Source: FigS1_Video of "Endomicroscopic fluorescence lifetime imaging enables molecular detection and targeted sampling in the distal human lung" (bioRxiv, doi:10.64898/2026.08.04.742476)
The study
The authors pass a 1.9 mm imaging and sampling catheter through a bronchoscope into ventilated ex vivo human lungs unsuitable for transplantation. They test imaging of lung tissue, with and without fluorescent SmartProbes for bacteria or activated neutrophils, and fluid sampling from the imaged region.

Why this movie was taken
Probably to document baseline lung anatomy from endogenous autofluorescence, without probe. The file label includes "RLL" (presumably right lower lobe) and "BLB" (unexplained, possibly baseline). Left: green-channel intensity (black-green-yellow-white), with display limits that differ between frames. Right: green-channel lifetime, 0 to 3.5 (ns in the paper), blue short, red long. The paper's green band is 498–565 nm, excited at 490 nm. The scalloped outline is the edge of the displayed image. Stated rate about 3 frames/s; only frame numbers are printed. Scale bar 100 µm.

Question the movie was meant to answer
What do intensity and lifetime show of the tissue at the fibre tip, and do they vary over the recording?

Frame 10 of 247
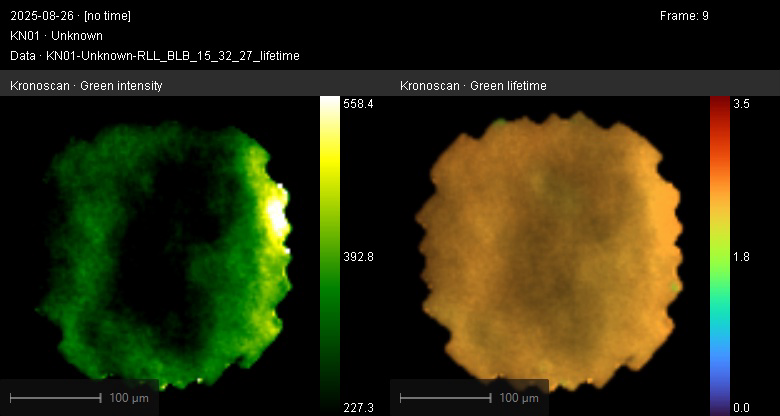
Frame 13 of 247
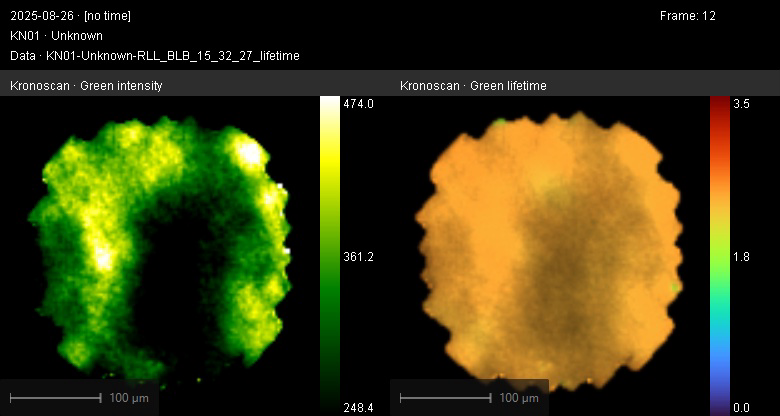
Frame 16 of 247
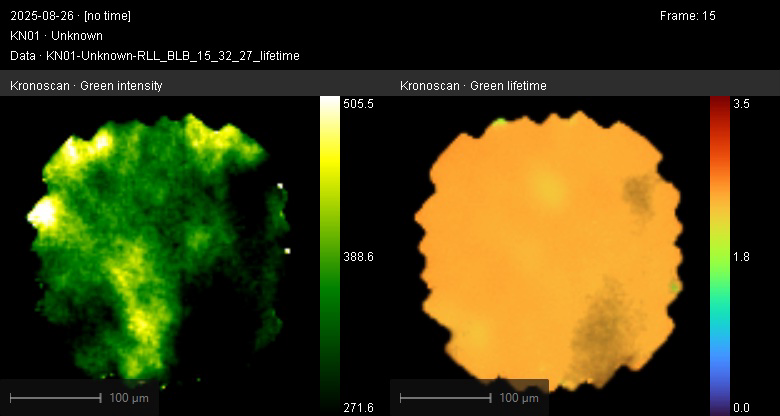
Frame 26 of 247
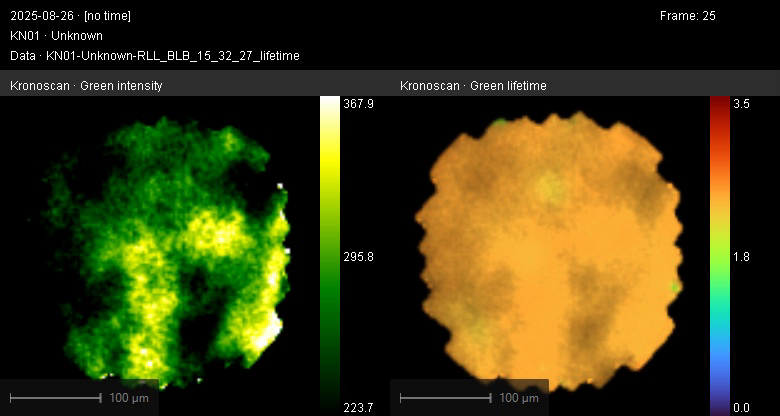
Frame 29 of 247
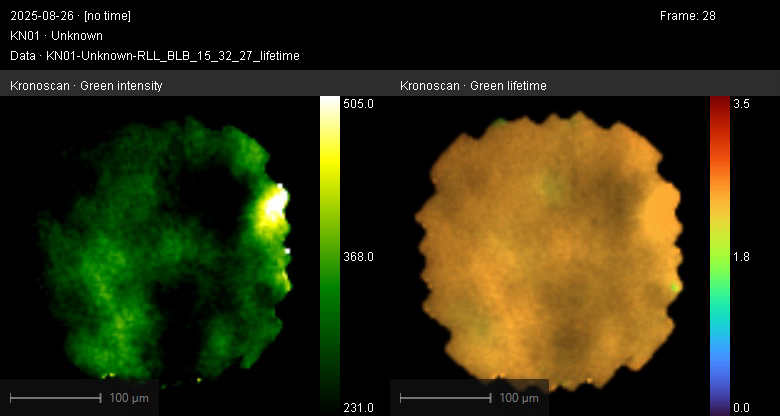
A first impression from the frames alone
One breathing clock keeps phase for the whole recording, and almost every slip falls on its dim phase. Seen: the field is dimmest at printed counters 9, 26 and 43. Stepping forward by 17 gives 60, 77, 94, 111, 128, 145, 162, 179, 196, 213, 230 and 247. The later events noted fall within a few counts of these: the change to new tissue (about 57-65), the reorganisation (75-78), the flicker (94), the brightness dips (starting 107 and 124), the spurts (144 and 161), the slips (176-178 and 192-195) and the last bursts (209-213, 228-231, 245). Inference: the rhythm is phase-coherent through a complete change of tissue and across the counter gap, which suits a ventilator far better than catheter handling. In the early swing this phase is when light from walls and airspaces is lowest, as if contact is weakest. Septa may therefore slip when the force pressing them to the tip is smallest, rather than when the lung pulls hardest. The later ratcheting would then be stick-slip released by unloading.

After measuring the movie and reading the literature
Ventilator stroke times tissue jumps at fibre tip
In this one recording a roughly 17-frame rhythm, close to the ventilator's set breath rate, persists after the view changes completely, and all five large late jumps of the tissue start within three frames after the expected fast stroke, but they are not tied to the image being dim.

What cannot be tested comes first: there is no ventilator pressure or tip-force trace, so cause and mechanism are inferred. And the central claim, that slips fall on the dim phase, came out negative.

A ventilated lung slides past a parked catheter. I rebuilt intensity from each frame's display limits and measured motion by optical flow and frame-to-frame correlation.

One rhythm is seen. In the first 53 counts three fast strokes start at 5, 22 and 39. After the tissue in view has changed completely, the image looks still, yet vertical flow turns negative at 91, 107, 124, 142 and 158: 5 of 5 within one count of prediction, with no extra reversal. After count 165, an automatic detector finds five large jumps; 5 of 5 start 0-3 counts after predicted stroke onset. With a lower threshold it is 5 of 6, the exception at 188, and lower still the concentration is no longer significant. Elsewhere bursts do not follow the rule: 1 of 3 during entry to new tissue, 3 of 9 early, 3 of 9 in the still section. Late vertical flow shows no rhythm. 'Almost every slip' therefore shrinks to five events in one movie.

Dimness fails. Of 15 grid points only 5 are in the dimmest quarter of their cycle, about chance, and none of the five jumps begins dim. In S5 the field is brightest near the end of the stroke.

The ventilator is the likely source. It was set to 12 breaths/min; at about 3 frames/s that is about 15 frames, and 17 would need 3.4 frames/s. S5, labelled as the same subject, lobe and date, has the same period before count 160. Its bursts match the onset in 1 of 5, 5 of 6 and 4 of 11, so the jump timing is not reproduced.

The fast stroke, perhaps inflation, may break the tip's grip. Correlation is 0.10-0.53 across jumps and 0.61-0.86 within holds, but partial recovery allows plain elastic motion. Release at weakest contact has lost its evidence without being excluded.

The paper states the breath rate and names motion artefact, but nothing I read or viewed relates motion to breath phase (Figs. 1-5 and S1-S5). Breath-driven scene changes in lung lifetime endomicroscopy are already described in PMC12251131. What remains is a small, unreplicated timing detail in an ordinary breathing motion.

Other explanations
1. Slips at minimum contact force. For: the early fast stroke ends dim, 3 of 3. Against: 0 of 5 late jumps begin dim; grid points dim in 5 of 15; S5 brightest near stroke end. Needs a force trace. About 10-15%.
2. Operator handling. For: one-off brightening and new tissue at about 52-70, where bursts are on phase in only 1 of 3; the S1 legend puts alveolar entry near 20.38 s, file frame about 62 at 3 frames/s. Against, for the rhythm: one period in two movies. About 5% for the rhythm, perhaps 30% as a contributor to single late jumps.
3. Autoscaling or dropped frames. Against: linear scaling does not alter NCC apart from clipping; limits were read for every frame; no counter gap after 65. About 2%.
4. Perfusion pulsation. A centrifugal pump is described, so a 5 s pulse is not expected. About 2%.
5. Elastic in-and-out motion, not stick-slip. For: NCC across the last four jumps is 0.34-0.53, partial return; best rigid shifts are near zero for most. Against: holds differ more across jumps than within. About 40%.

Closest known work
Nearest: PMC12251131 (opened at passages), motion correction for lung fluorescence-lifetime endomicroscopy. Same: motion from breathing or fibre handling, optical flow, scene changes caused by natural breathing or operator movement. Left as new: only the timing of five large jumps in one movie relative to the stroke, and the failure of brightness as a phase marker.
PMC13294411 (opened at passages): confocal endomicroscopy in ventilated patients without breath-holds; no phase analysis in the passages read.
PMC5813038 (opened at passages): fibre endomicroscopy in free-breathing mice; no phase-locked slip in those passages.
PMC3061808 (not opened, search result only): subpleural alveolar microscopy under static and dynamic ventilation; different measurement.
A search for stick-slip at a lung endomicroscope tip gave only materials-friction papers.

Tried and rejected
Rejected: dimness as a clock (5 of 15 grid points). Rejected: 'almost every slip' over the whole movie (entry 1 of 3, early bursts 3 of 9, still-section micro-bursts 3 of 9). Rejected: a purely sideways step, since the best rigid shift restores NCC only to 0.29-0.60. Not significant: late vertical flow, horizontal flow at 80-170, S5 motion at 85-160 (p=0.17) and after 165. Selective loss of one breath phase in S5: before count 90, 21 of 21 missing counters fall in phases 4-8 of 17, but after 90 only 8 of 23, about chance, so it is not a property of the whole movie. Counter reading first failed because the crop clipped digits, corrected; a check stopped on a coding error and was rerun as a check. S2 not testable. Agreement of phase number between the two movies is not evidence, their starts being unrelated. About 20% of pixels are clipped at the lower display limit; limits and median follow the same course as the mean.

